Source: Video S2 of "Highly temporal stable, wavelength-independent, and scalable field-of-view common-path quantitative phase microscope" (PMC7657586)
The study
The authors build an interference microscope in which a coated glass plate and a pinhole make the object and reference beams, and test it on a resolution chart, polystyrene spheres and human red blood cells.

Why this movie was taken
To try the microscope on living cell membranes. Red blood cells from healthy human blood, washed and diluted in phosphate-buffered saline, lie on a glass slide; there is no stain and no vibration isolation table. Left: raw interferogram (scale bar 5 µm). Middle: phase map recovered from it, colour bar 0 to 3 rad; phase depends on both cell thickness and refractive index. Point A is on the background glass, point B on a red blood cell. Right: displacement map of one cell, apparently the one in the white box; colour is height in that frame minus the time-averaged height, in nm (red above average, blue below; bar labelled -200 to 200). Recorded at 100 frames per second for 1 min; the printed clock runs 00:00 to 00:59, read here as seconds.

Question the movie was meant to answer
How, if at all, do phase and cell height vary over time on the cell and on the background?

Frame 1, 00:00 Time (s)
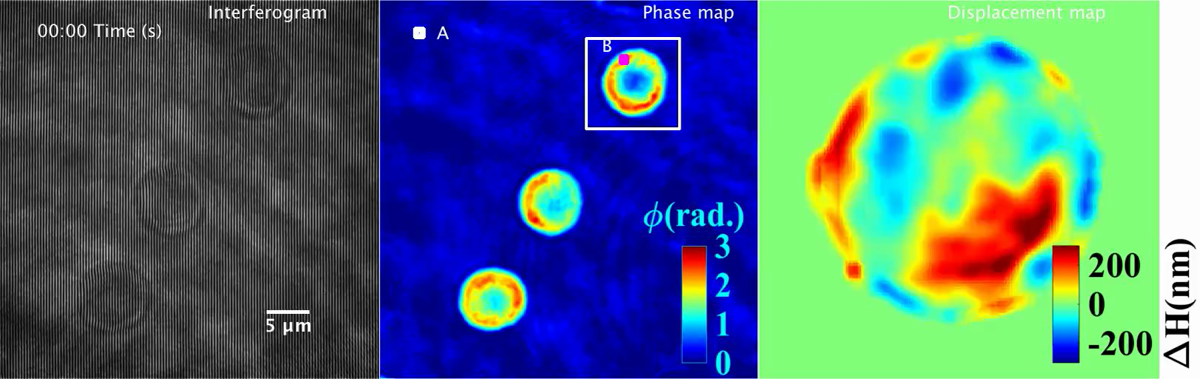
Three human red blood cells rest on glass in saline, and the experiment asks how much their flexible bodies move when left alone. A mature red cell has no nucleus or organelles. It is a concentrated haemoglobin solution held in a lipid bilayer, which is anchored to an elastic spectrin-actin network. Haemoglobin slows light more than saline does, so phase follows cell thickness if its concentration is uniform.

The boxed cell has kept its biconcave disc shape, about 7-8 µm across, with a rim near 2-2.5 rad around a much thinner dimple. The middle cell is thicker along one side, perhaps because it is tilted or deformed.

In other work, red cell membranes flicker by tens of nanometres, driven by thermal energy and possibly also by ATP-dependent remodelling of the skeleton. Here the boxed cell already departs from its own average: a broad patch across from B stands roughly 200 nm or more above its mean, while smaller patches elsewhere lie below theirs. That is large for flicker, so a slow shape change or tilt may contribute, and the thin strips at the edge could come from slight sideways shifts. Background point A, near zero phase, is the control for instrument drift. One frame cannot yet show rate or cause.

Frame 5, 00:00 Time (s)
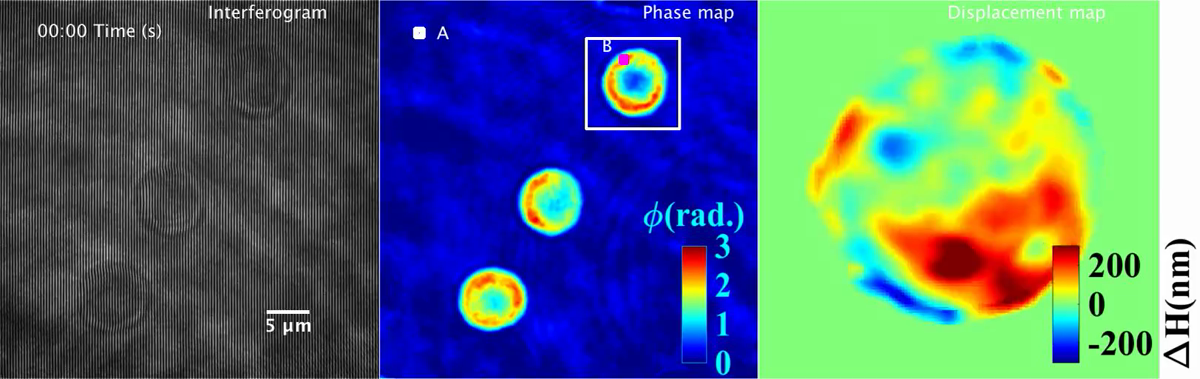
The boxed cell keeps its biconcave disc while its surface height shifts in patches, all within the first second of the clock. The raised region on the rim across from B persists, but its peak changes shape and spreads along the rim toward the cell edge. The low patch on the opposite side shrinks to a small spot. This fits a slow, broad deformation or tilt with faster, smaller fluctuations on top. In membrane theory, broad undulations are larger and relax more slowly, because bending them costs little energy and fluid on both sides damps them.

Flicker is probably not the whole story. The high strip at one edge fades as a low strip nearby deepens, as a slight slide of the cell could produce. The raised area also outweighs the lowered area, although the cell's haemoglobin should stay constant, so phase noise may contribute. A looks steady, but 200 nm of cell is only about 0.1 rad, too little to judge on this scale.

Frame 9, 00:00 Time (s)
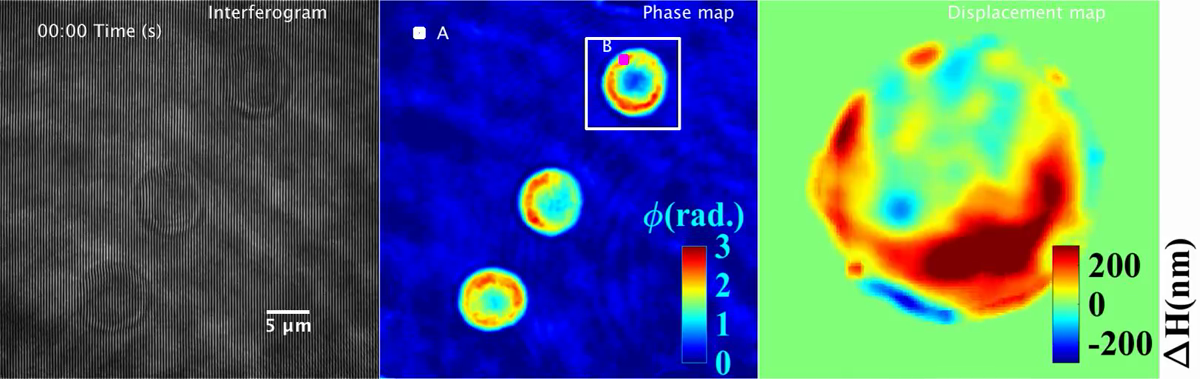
The boxed cell still holds the same broad imbalance against its average shape, while smaller height changes flicker over it. The rim opposite B stays above its mean and its highest zone swells and shrinks without a steady trend. Between rim and dimple, low spots weaken in one place and deepen in another nearby, so the shrinking patch I described earlier was probably fluctuation rather than a trend.

Part of the lasting pattern is position. Beyond the raised rim, the outer edge stays low, while the edge on the flank beside B is partly raised. The cell's outline sits about 20-30 nm toward that flank from its average place, which on so steep a flank shifts apparent height by roughly 100 nm. That is too little to lift the broad rim opposite B by 200 nm or more, so the rim itself is probably thicker there than on average, with the membrane and spectrin network bent around extra haemoglobin solution.

The brief changes could be thermal membrane undulations, with some phase noise added. The disc's form shows no visible change.

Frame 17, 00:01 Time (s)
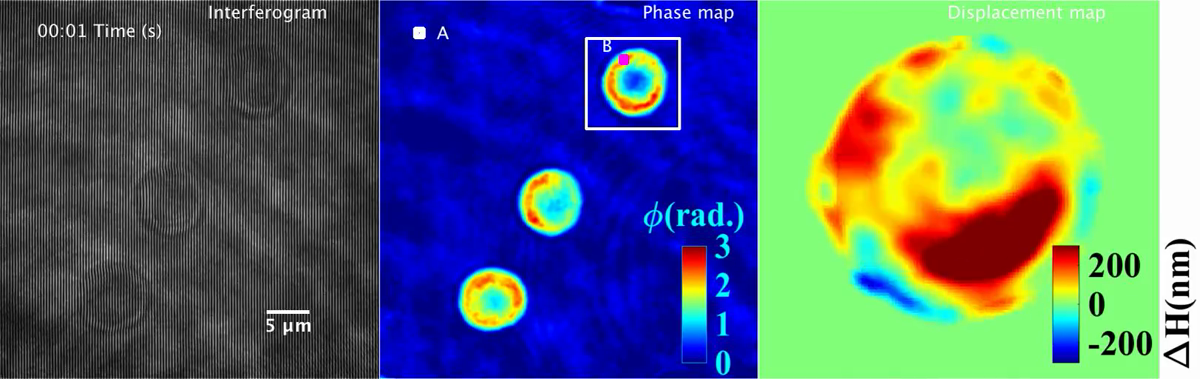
The boxed cell's rim thickens against its average in two places, while the dimple stays closer to its mean. Opposite B, the raised zone first contracts, then regrows into a smoother, broader crescent whose peak exceeds the scale. On the flank next to B's side, a narrow raised edge strip broadens inward onto the rim, and the low spot between rim and dimple fades. The broad parts change over many frames, as expected for long-wavelength bending of membrane and spectrin network damped by cytoplasm and saline.

A small sideways offset cannot produce this regrowth. The low outer strip was deepest when the crescent was smaller, weakened by about half as the crescent grew, then partly returned, while the cell's outline moved by only 10-20 nm. Local deformation is therefore the better reading. Haemoglobin flowing from elsewhere should leave matching low areas, but few appear, so an offset in the height map remains possible. The disc and A show no visible change.

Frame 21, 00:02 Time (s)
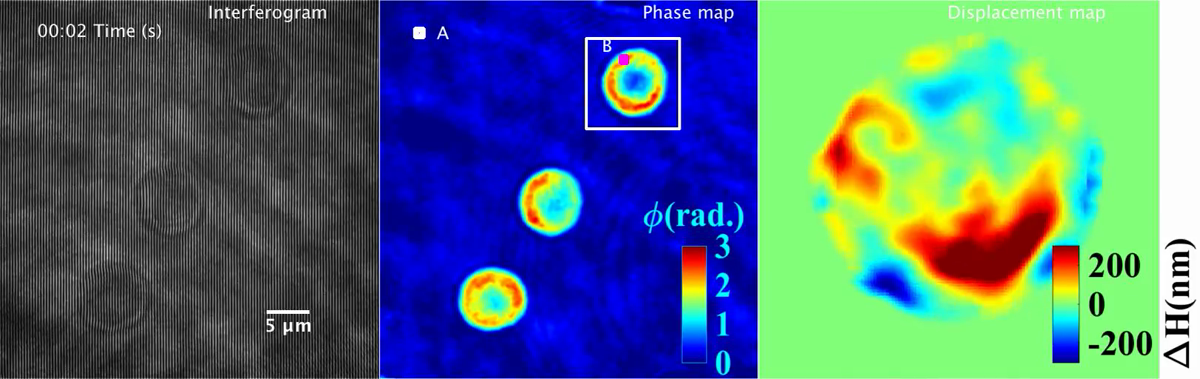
The boxed cell's two thickened regions subside together, while the dimple changes much less. Opposite B, the crescent retreats mainly from its dimple side and becomes notched, though its core stays beyond the scale. On the flank toward B's side, the broad raised patch breaks into a thin hook. Just outside the crescent, the low edge strip first weakens, then deepens and condenses into a compact patch, while a second low spot appears at the crescent's other end.

The rim loses about 60 nm on average and the dimple only about 10 nm, so local bending of the membrane and its spectrin network probably takes part, with cytoplasm flowing between regions. But no comparable gain offsets the widespread drop, and a red cell is unlikely to lose that much haemoglobin or volume so quickly. The phase map's average over the cell does not fall in this step, so part of the drop is probably an offset in how phase was turned into height rather than a change in the cell. The disc itself looks unchanged.

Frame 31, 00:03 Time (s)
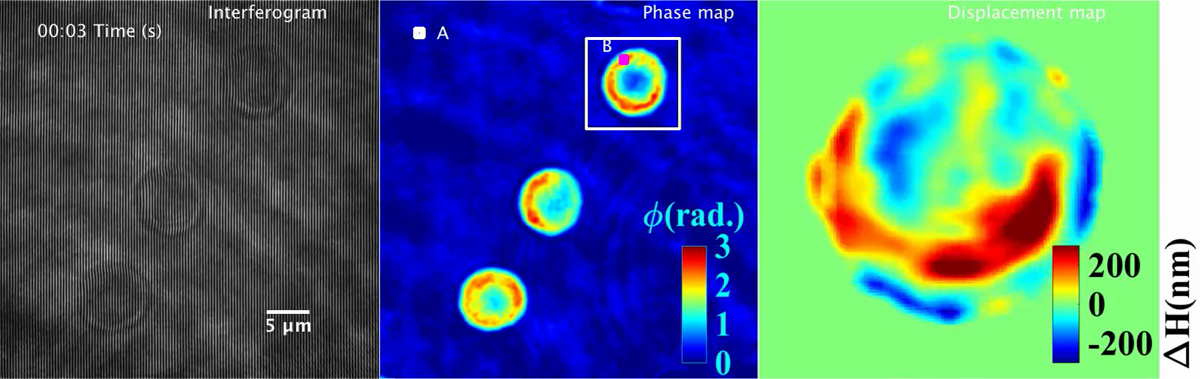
The boxed cell now carries the four-part signature of a disc sitting slightly off its average place, toward the flank next to B, so a sideways offset is part of the picture. On that flank the outer edge is high and the slope down to the dimple has turned low; across the cell the rim's inner side is high and the edge beyond it has sunk into a long, deep strip. The cell's outline sits about 50 nm toward this flank. On slopes this steep, that shifts edge height by 100-200 nm without any haemoglobin moving.

Sliding does not explain everything. The crescent opposite B first shrinks as the interior falls, then regrows with two separate peaks and joins the raised flank through a band along the rim. Membrane and spectrin network are probably bending locally there, while the brief interior drop may be a shared offset in the height map, since the phase map's average over the cell does not follow it. The discs and A show no visible change.

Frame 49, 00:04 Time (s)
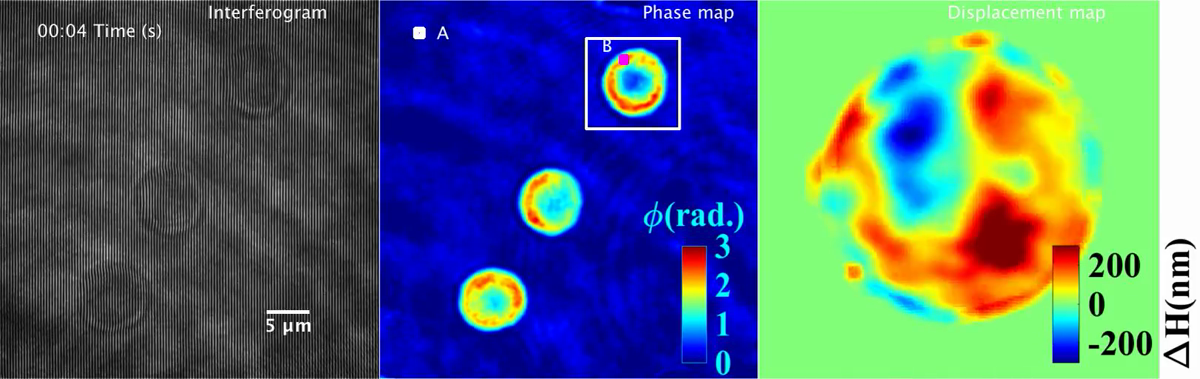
The boxed cell's dimple now seems to shift within the cell outline, which points to bending on top of the small slide. The sideways signature first strengthens, as the two peaks opposite B fuse into one crescent above a deep, low outer strip. That strip then weakens unevenly, and part of the edge beyond the crescent rises above its mean, as the outline moves back about 30 nm toward its average place. Yet the inner slope on B's side stays low and its opposite stays high, as a dimple displaced toward B would make them. Sliding therefore accounts for the edge better than for the interior.

The crescent also breaks up, regrows and ends as a compact mound nearer the dimple, while a second raised patch forms on another part of the inner rim. Broad bending of membrane and spectrin network, with haemoglobin solution flowing beneath, could do this. Raised areas still outweigh low ones, so an offset in the height map remains possible. The discs and A look unchanged.

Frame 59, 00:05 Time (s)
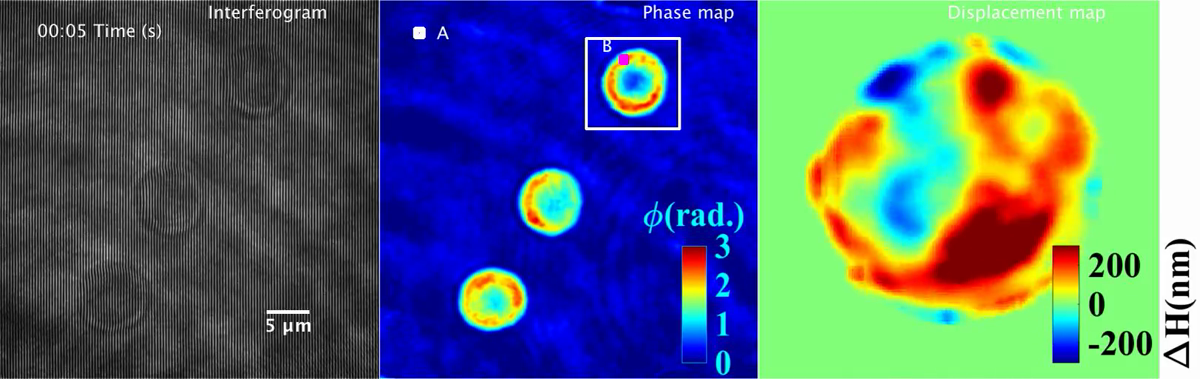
The boxed cell's thinned region moves along the dimple's slope instead of staying beside B, so the dimple is probably being reshaped rather than held displaced toward B, as my last note implied. The deep low just inside B weakens over several steps while its centre drifts toward the neighbouring flank, and a separate low patch grows at the rim edge beside B. A disc slid toward B should be raised there, and the low strip beyond the opposite rim has mostly faded, so sliding now explains less.

Opposite B, the thickened mound spreads into a long crescent along the rim, contracts, then stretches again, never losing its core. Slow bending of membrane and spectrin network, with haemoglobin solution redistributing beneath, would fit this wandering around a persistent imbalance. Tilt or uneven phase drift could also contribute, since raised areas still dominate. The disc outlines and A show no visible change, so nothing here separates thermal from ATP-driven motion.

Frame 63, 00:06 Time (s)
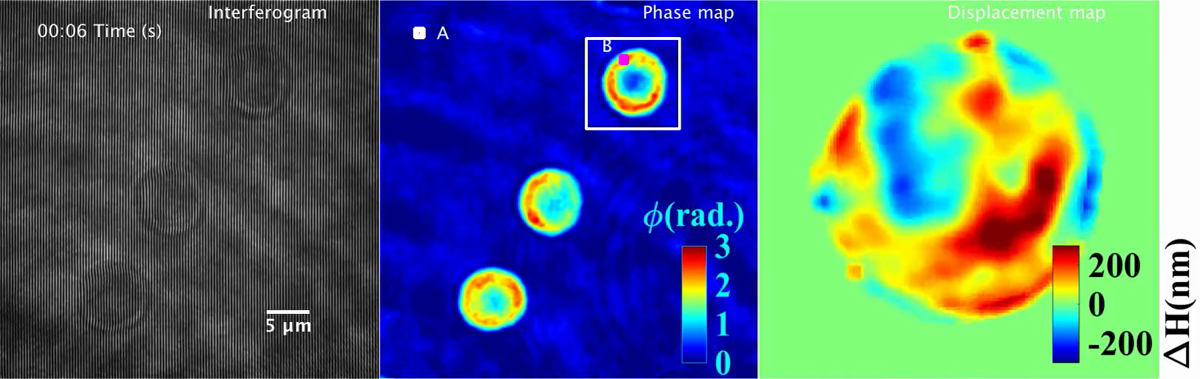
The boxed cell loses height over most of its surface, then reshapes locally. The mound opposite B first broadens slightly, then shrinks to a core, and the raised patch on the rim near B weakens as well. Dimple, rim and edge all fall by a similar 30-60 nm within about 0.2 s, few areas rise to receive displaced haemoglobin solution, and rapid volume loss is unlikely. The phase map shows well under half of this fall, so a shared offset in the height map probably accounts for most of it.

An offset cannot explain the last step. The mound's arm along the rim strengthens into a hook while the dimple's opposite slope, where two low patches have joined, deepens into a long trough, and a low strip appears at the cell edge beyond the hook. This resembles a slide toward that flank, but the outline moves by no more than about 10 nm, too little to make the trough. Bending of membrane and spectrin network is therefore the better explanation, with haemoglobin solution perhaps leaving the trough for the hook. The discs and A look unchanged.

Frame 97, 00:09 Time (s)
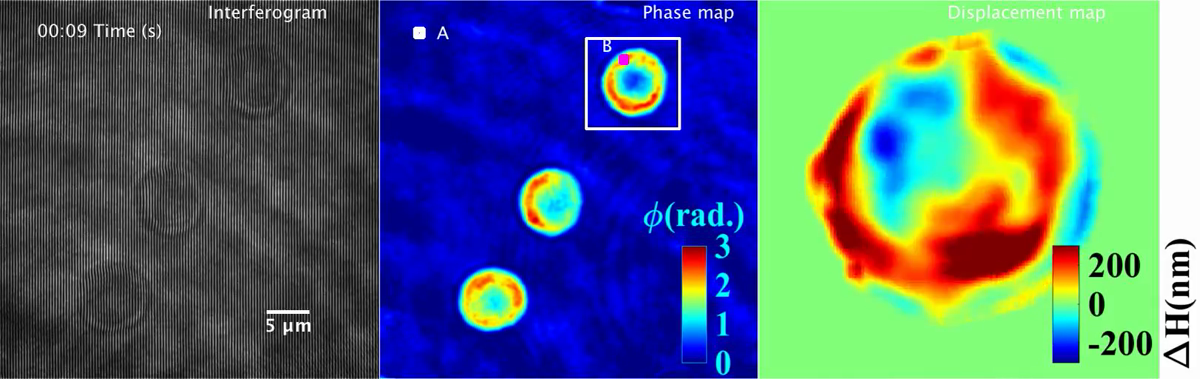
The boxed cell first thins beside B, then regains height there and ends with much of its rim above average around a low inner slope. The long trough deepens, and just before 8 s a second low spreads over the rim at B, falling beyond -200 nm, while the crescent opposite shrinks to a narrow strip. Within about a second the B-side low eases and the crescent regrows, so this is a reversible excursion, not lasting thinning.

At the low point the outline sits about 50 nm away from B, so sliding explains some of the low edge near B and the high edge opposite. It is too small for the depth over the rim itself, where membrane-skeleton bending, with haemoglobin solution flowing beneath, probably adds.

By 9 s, the trough-side edge forms a high arc beside a low inner slope, while the opposite rim is high and its outer edge low. The outline has meanwhile moved to 50-70 nm toward the trough flank, so this pattern includes a real slide. Sliding alone would not give such a large net gain, so an offset in the height map may add. The discs and A look unchanged.

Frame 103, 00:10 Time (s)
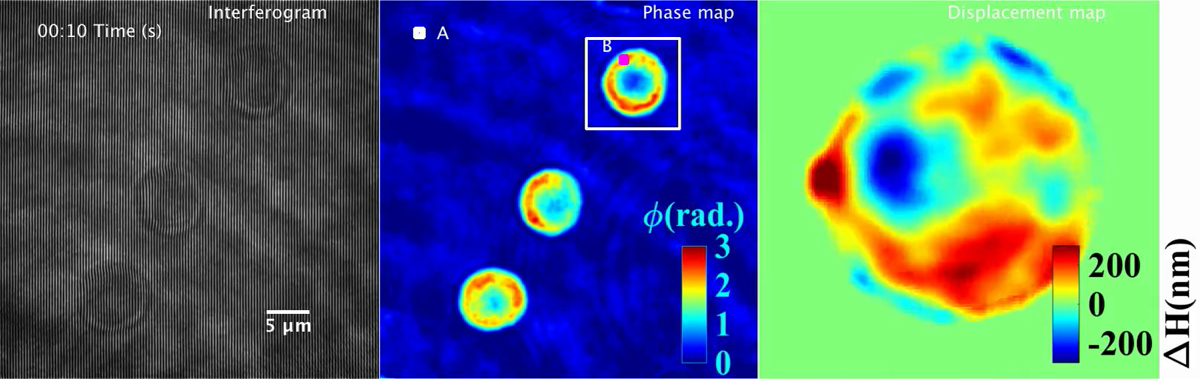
The boxed cell deepens one side of its dimple locally while its thickened rim subsides, which looks more like bending than a slide. On the trough-side inner slope, separate low spots merge into a long trough and end as a compact, rounded pit beyond -200 nm. The raised arc outside it flickers, then contracts to a small knob, and the low strip on the opposite edge largely fades. The outline moves back by 30-50 nm from the trough flank, so the fading arc and strip fit a relaxing slide; the pit deepens while that slide eases, so it must have another cause.

Opposite B, the crescent loses its beyond-scale core over several steps and spreads toward the cell edge, while the edge near B turns low, as a small shift of 15-30 nm away from B would give. Membrane and spectrin network probably bend over the pit, displacing haemoglobin solution, but the net height loss is nearly absent from the phase map and suggests some offset in the height map too. The discs and A look unchanged.

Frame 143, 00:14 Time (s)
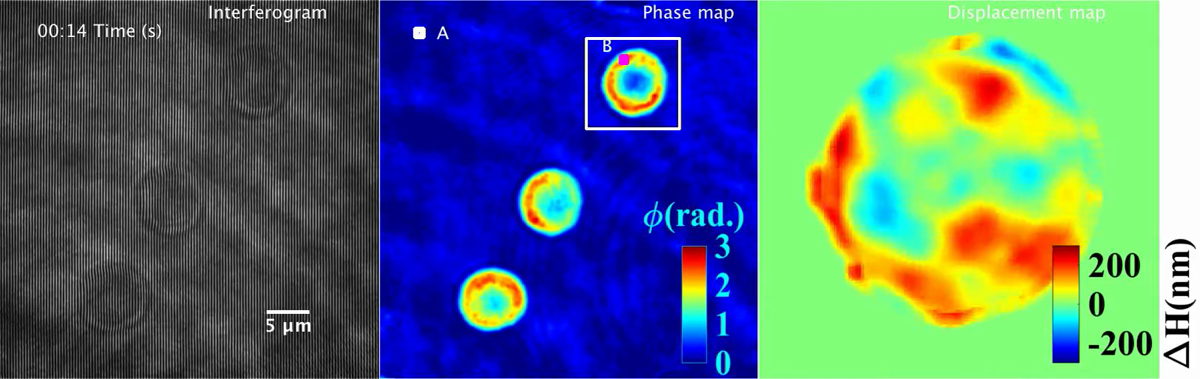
The boxed cell refills its pit in steps, then briefly thickens around most of its rim. The trough-side low spot weakens, deepens again near 12 s, almost disappears by 13 s and returns only shallowly, so it is a recurring deformation rather than lasting thinning. As it fills, the raised edge beside it broadens inward onto the rim. A simple slide would strengthen the high edge and low slope together, so bending of the membrane and spectrin network, or tilt, fits this step better.

By 13 s, raised zones nearly encircle a dimple close to its mean. Haemoglobin solution pushed into the rim should leave the dimple thinner; a positive phase offset could hide that loss, or could itself create part of the apparent gain. The ring then subsides, leaving a narrow high edge beside the shallow pit, so some sliding remains possible. Opposite B, the crescent's core wanders along the rim before splitting into weaker patches. The discs and A look unchanged.

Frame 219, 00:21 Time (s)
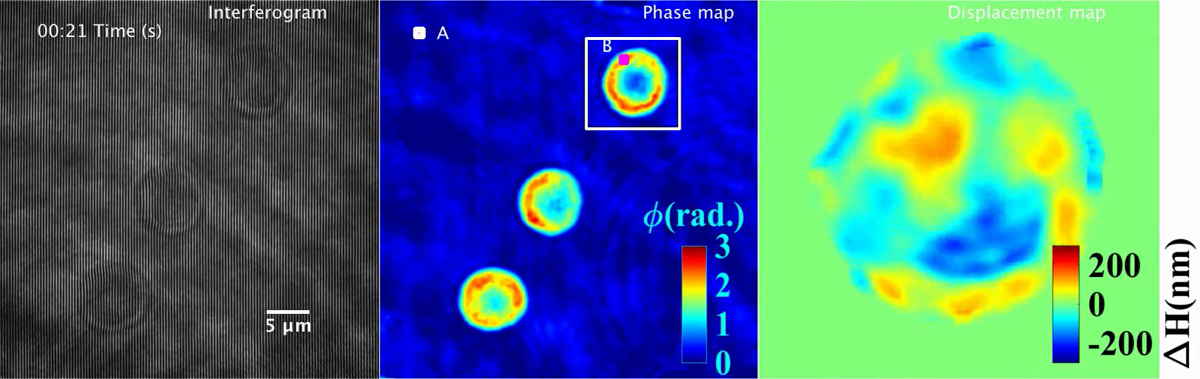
The boxed cell reverses its long-standing imbalance: the rim opposite B, above average through almost all of the record so far, drops below it. The crescent weakens several times between 14 and 18 s, then condenses into a compact mound beyond the scale at 19 s. About a second later a low patch occupies that region, and by 21 s it is a broad trough reaching about -200 nm in places, a fall of over 400 nm that takes little more than a second and is fast beside the earlier slow reshaping.

The phase on that rim falls with it, by nearly 0.3 rad, while the glass just outside stays steady, so the cell really becomes optically thinner there. The outline moves only 10-20 nm across the drop, too little for a slide or slip to be its main cause. A slower drift of about 40 nm away from the trough flank, spread over 14-21 s, does fit the fading of the raised edge there. Membrane-skeleton bending, moving haemoglobin solution toward the dimple's B side, where a high patch forms, is the better reading of the drop.

The earlier imbalance was therefore a temporary state, measured against a full-minute average. Nothing here separates thermal from ATP-driven causes.

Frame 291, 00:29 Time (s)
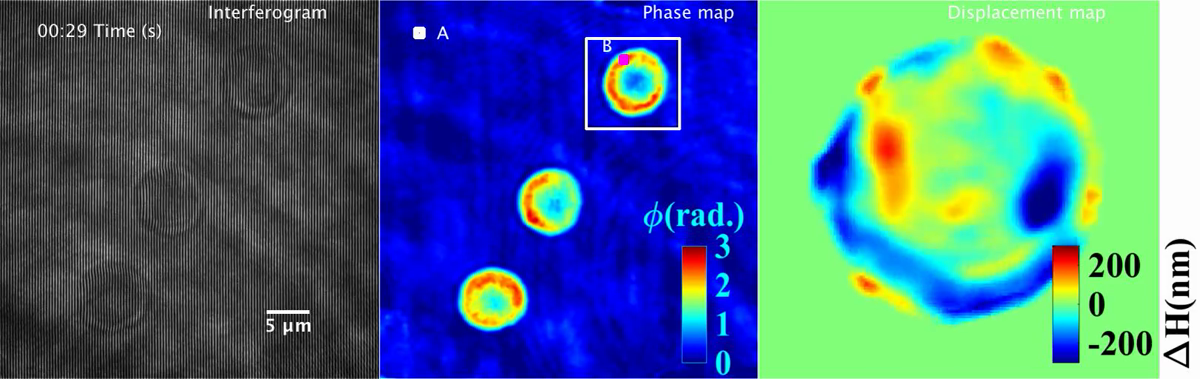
The boxed cell keeps the rim opposite B thinned for about 6 s after the reversal, then redistributes the imbalance around its edge. The thinned region sweeps into an arc along a neighbouring flank at 23 s, returns opposite B, and condenses into a compact pit by 25 s. That changing form suggests bending of the membrane and spectrin network, with haemoglobin solution moving beneath. Around 26 s much of the cell rises while the pit weakens, then it falls again; a shared offset in the height map probably contributes, because the phase map's average does not fall with it.

By 29 s, the edge opposite B has turned from high to a long, deep low, continuing round one flank whose inner slope is high. The other flank shows a slightly raised edge with a low inside. The outline has moved about 20-30 nm toward that flank and B's side, which fits the edge pairing. The low is a compact pit beyond -200 nm, much deeper than its edge is high, so local bending probably adds. The discs and A look essentially unchanged.

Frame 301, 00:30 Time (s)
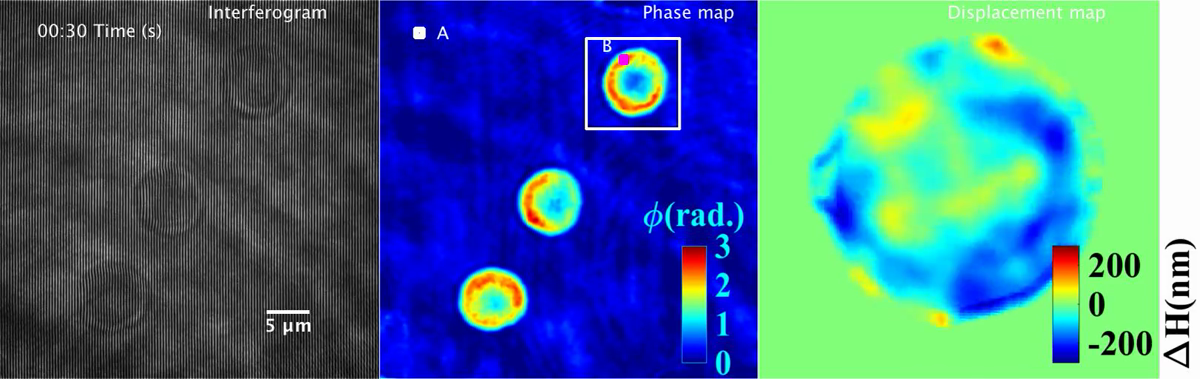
The boxed cell first thickens around its dimple, then loses height across most of its surface, ending with a low band on the rim opposite B and along the flank where the compact pit lay. In the first few tenths of a second the other flank's high inner slope extends into an arc beside the dimple, and the pit shrinks. The arc then breaks up as the edge low opposite B widens inward, briefly forms a separate pit beside a raised edge, and becomes shallower there.

The sideways pattern has largely gone, so my last note's slide was at most brief. The moving low region fits bending of the membrane and spectrin network. A thinned rim beside a near-average dimple could mean haemoglobin solution moving inward, but the dimple gains too little to balance the loss. The initial rise lifts dimple and rim by a similar 40-50 nm while the phase map's average over the cell falls, so a shared offset in the height map probably makes much of that rise and may distort the later fall. The discs and A look unchanged.

